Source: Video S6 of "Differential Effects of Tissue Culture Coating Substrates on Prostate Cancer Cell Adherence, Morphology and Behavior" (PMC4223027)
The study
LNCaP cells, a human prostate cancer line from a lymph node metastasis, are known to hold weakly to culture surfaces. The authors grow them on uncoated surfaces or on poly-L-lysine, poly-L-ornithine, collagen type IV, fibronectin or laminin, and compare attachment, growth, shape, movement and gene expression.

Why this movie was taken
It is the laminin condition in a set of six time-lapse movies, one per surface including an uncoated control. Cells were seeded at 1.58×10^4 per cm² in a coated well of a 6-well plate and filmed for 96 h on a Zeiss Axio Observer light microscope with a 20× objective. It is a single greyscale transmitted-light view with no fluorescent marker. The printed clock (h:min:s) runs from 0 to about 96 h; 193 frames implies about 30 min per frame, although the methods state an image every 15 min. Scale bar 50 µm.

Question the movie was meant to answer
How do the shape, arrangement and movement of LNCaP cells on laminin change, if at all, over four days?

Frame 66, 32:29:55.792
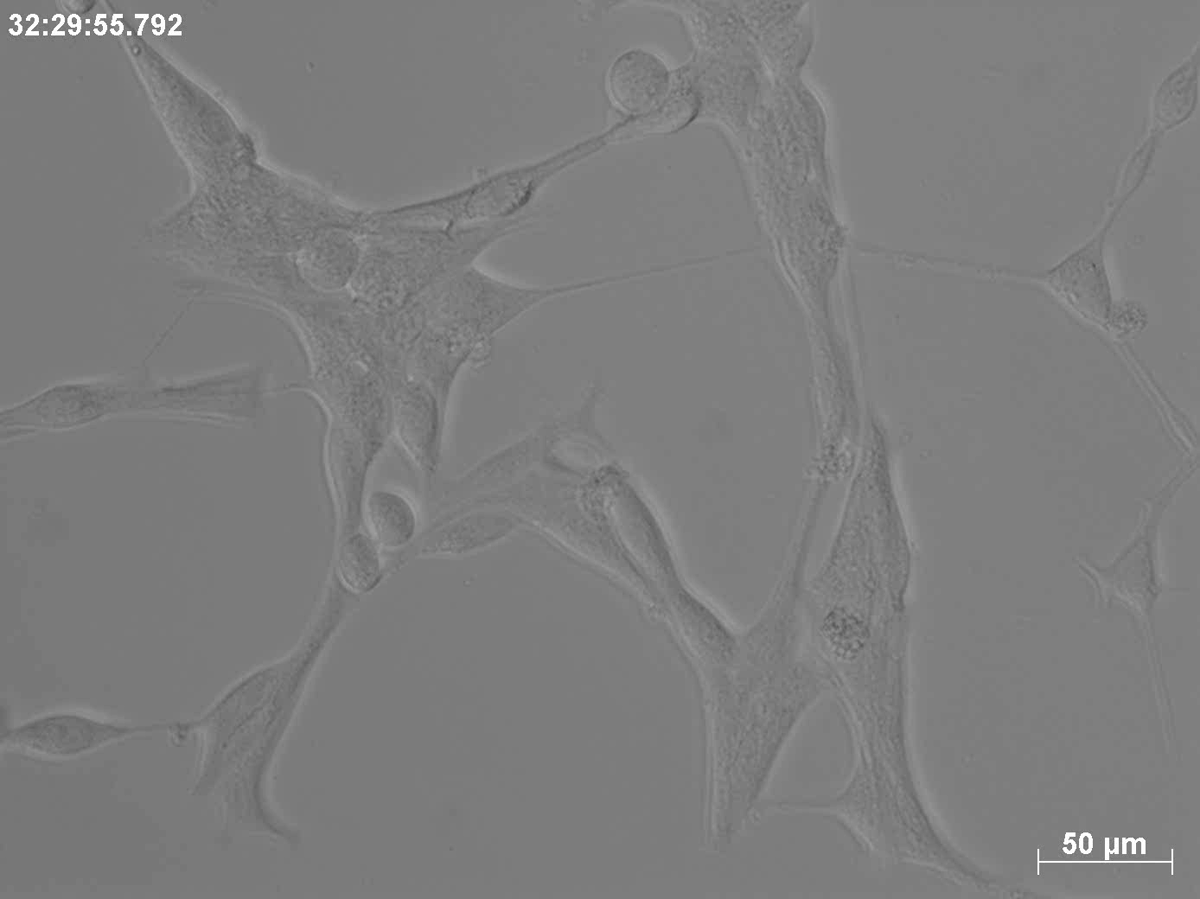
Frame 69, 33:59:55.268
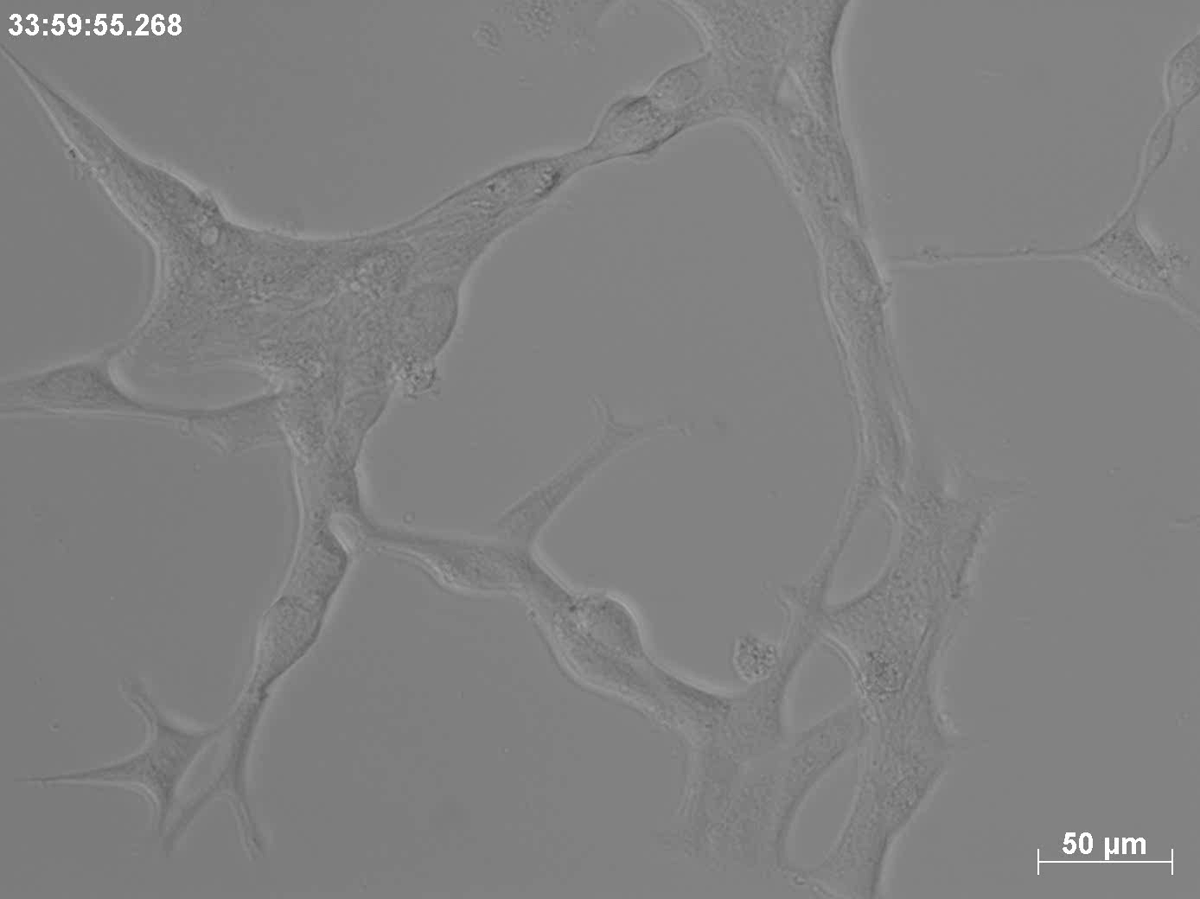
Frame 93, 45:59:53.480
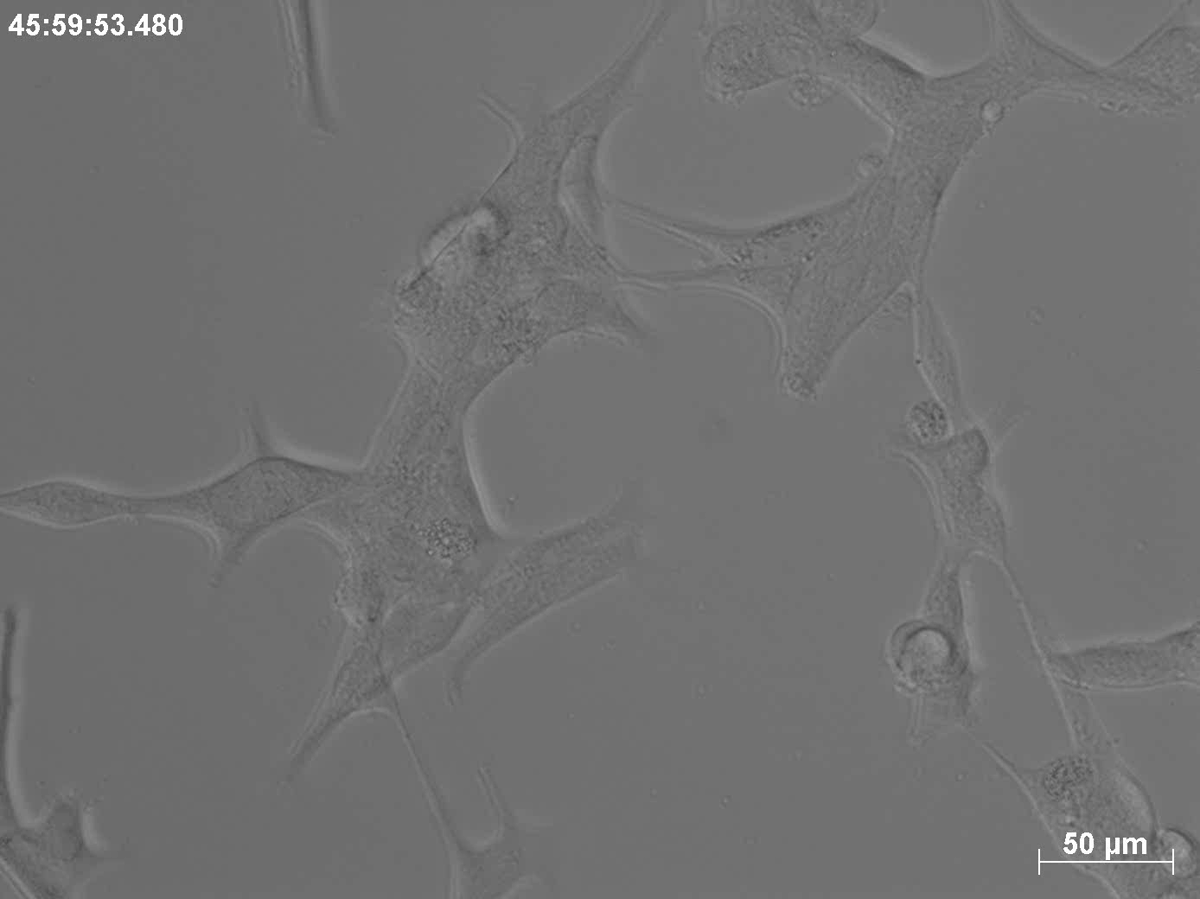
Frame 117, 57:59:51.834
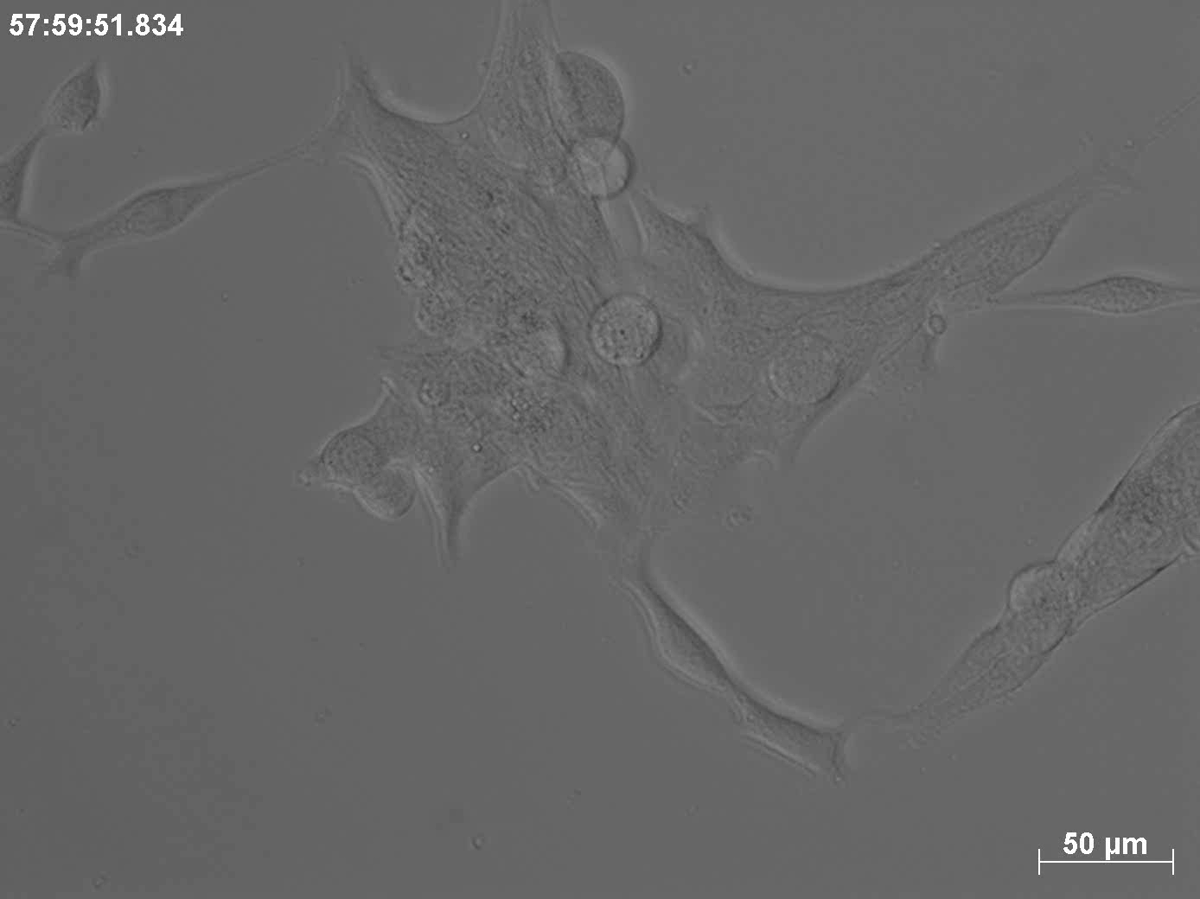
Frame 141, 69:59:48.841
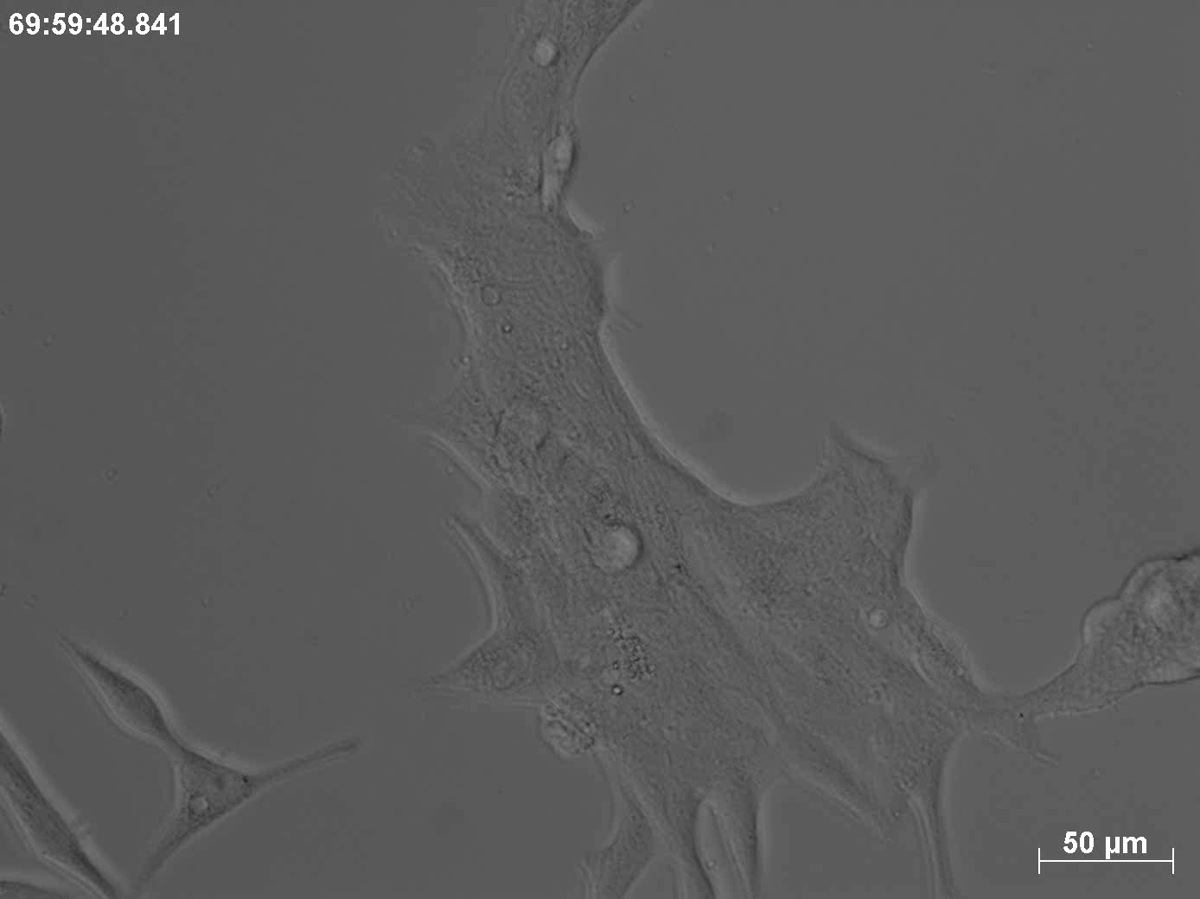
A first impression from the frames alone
Possible cell-in-cell structure: a smooth bright sphere cupped by a crescent-shaped neighbour, later irregular. Seen: at 46 and 46.5 h a bright smooth body, roughly 15 µm across against the scale bar, sits inside a larger rounded outline with a dark crescent along one side. At 49 h a bright smooth sphere is seated in or on a flat cell of the same group. At 54.5 h a bright, irregular body lies in a cell there. Established: crescent-shaped hosts around a round inner cell are typical of entosis, which depends on E-cadherin and contractility and can be promoted by mitotic rounding or weak matrix adhesion. Entotic inner cells often degrade over hours. Inference: these cells hold weakly to the surface, cohere strongly and contract, so entosis is plausible here, and smooth-to-irregular would fit death of the inner cell. A large vacuole, or a rounded cell lying on a neighbour and out of focus, could look the same. Continuity between 46 and 54 h is only probable. The notes do not discuss this.

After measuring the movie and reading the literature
A cupped round cell, not shown swallowed
One bright round body in a prostate cancer cell culture looked for four to five hours as if it sat inside a neighbour, but nothing shows it was swallowed, its end is unclear, and the dying body seen later is a different object.

The test that would settle this, labelled membranes in depth, cannot be run on a single transmitted-light plane, and the one test of the ball's fate that could be run was inconclusive. What follows concerns one event.

The first reader saw a bright ball cupped by a crescent in a chain of LNCaP cells on laminin and proposed entosis followed by death of the inner cell. The ball is real: it is there in 9 of 9 frames from 45.5 to 49.5 h, 15-19 µm across, with a paler outline beside it in frames 93-96. No splice or focus jump explains it.

The ending does not belong to it. A bright clump lies lower in the same chain already at 45.5 h, and clump and ball are seen together until 49.5 h; the irregular body at 54.5 h lies in the clump's group. So no healthy-to-dying sequence was recorded for the ball.

The start is seen: the strand breaks between frames 89 and 90, and its free end recoils and blebs on to the next cell, where the ball appears. That the break caused the rounding is inferred. The end is unresolved. At 50 h the whole group has recoiled and a granular half-dome, roughly where the ball was, flattens by about 52 h. Its distance to a landmark in the neighbour jumps from 26-31 to 40 µm, so identity is not confirmed.

The same look arises elsewhere. Of six look-alikes followed on four surfaces, five lost their round shape within 0.5-3 h and the cells looked spread, and one turned granular. They warn that a projected crescent is not proof of enclosure. But they were picked, not sampled, none was proved to lie outside its neighbour, and all were shorter than the 4-5 h seen here. A separate sphere in the main movie lasts about 10 h and is unexplained.

I favour rounding and blebbing after recoil, against or over a neighbour (about 60%). Active rounding on partial loss of adhesion, with respreading, is published. Reversible entosis is about 20%: release is documented in adherent MCF7, the duration fits, and the outline looks closed in some frames. A vacuole or bleb is about 12%.

The source paper mentions aggregates and round cells on laminin but no cell-in-cell structure in the passages read; Fig 4C shows round cells on an aggregate without comment, and Figs 5 and 6 do not address it. Nothing new is demonstrated, and the finding is scored low.

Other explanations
Partial or reversible entosis with release, about 20%. For: closed-looking outline in 93-96, blebbing recoiled cell as possible invader, 4-5 h duration, published release (4 of 13 followed MCF7 inner cells). Against: no crescent nucleus visible, outer outline lost by 98 while the sphere persists to 100. Untested: enclosure.
Large vacuole or bleb of one cell, about 12%. For: smooth bright side, appearance beside blebs, loss within one 30 min interval, landmark jump at 101. Against: textured core, speckled at 99-100; the texture window may include edges, so this is weak.
Mitotic rounding on the neighbour, about 5%. Against: no two daughters seen after 100; onset follows a strand break. Some look-alikes may be mitotic.
Completed entosis with inner-cell death, about 3%. The stated smooth-to-irregular sequence joins two objects seen together in frames 92-100. Degradation stages in adherent MCF7 took many hours (about 1, 7, 3, 3 and more than 24 h).
Focus, drift or splice artefact: not the cause of the sphere.

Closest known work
Nearest to the preferred reading: PMC10165398 (passages read). Interphase HeLa cells round up actively on partial loss of adhesion and can respread. Differs: enzyme-induced detachment, not a broken strand, and no neighbour.
Nearest to the first reader's claim: PMC5624876 (passages read). Entosis in adherent A431 and MCF7 shown by time-lapse and electron microscopy, 1.5-2% of cells, 4 of 13 inner cells released. Differs: enclosure proved there, not here.
PMC5505699 (passages read): entosis driven by mitotic rounding and de-adhesion. Differs: no mitosis or enclosure shown here.
PMC9102690 (passages read): review; inner cells may escape. Its references list Liu et al. 2019 on entosis induced by nintedanib in prostate cancer cells, which my search did not return, not read.
Left as new: nothing demonstrated; only one undecided LNCaP example after a strand break.

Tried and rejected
Landmark test of the sphere's identity across frames 100-101: inconclusive, slightly against (26-31 µm before, 40-48 µm after; object positions set by eye). Band-pass blob detector: thousands of hits, not specific (an earlier version printed nothing). Disk-and-ring detector: found the target in 9 of 9 frames but also debris, edges and clock text, so coatings were not compared. Texture of crescent (2.5-4.5) and sphere (3.5-3.9) in 93-96 overlap, so texture cannot say whether the crescent is a clear bleb or cytoplasm. A longer-lived bright sphere in the central aggregate, detected in each frame 123-144 (about 61 to 71.5 h) and fading in 145-146, is a better candidate for an enclosed body or vacuole; it also shows that not all round bodies here resolve within 3 h. Its origin and fate are unclear and no claim is made.

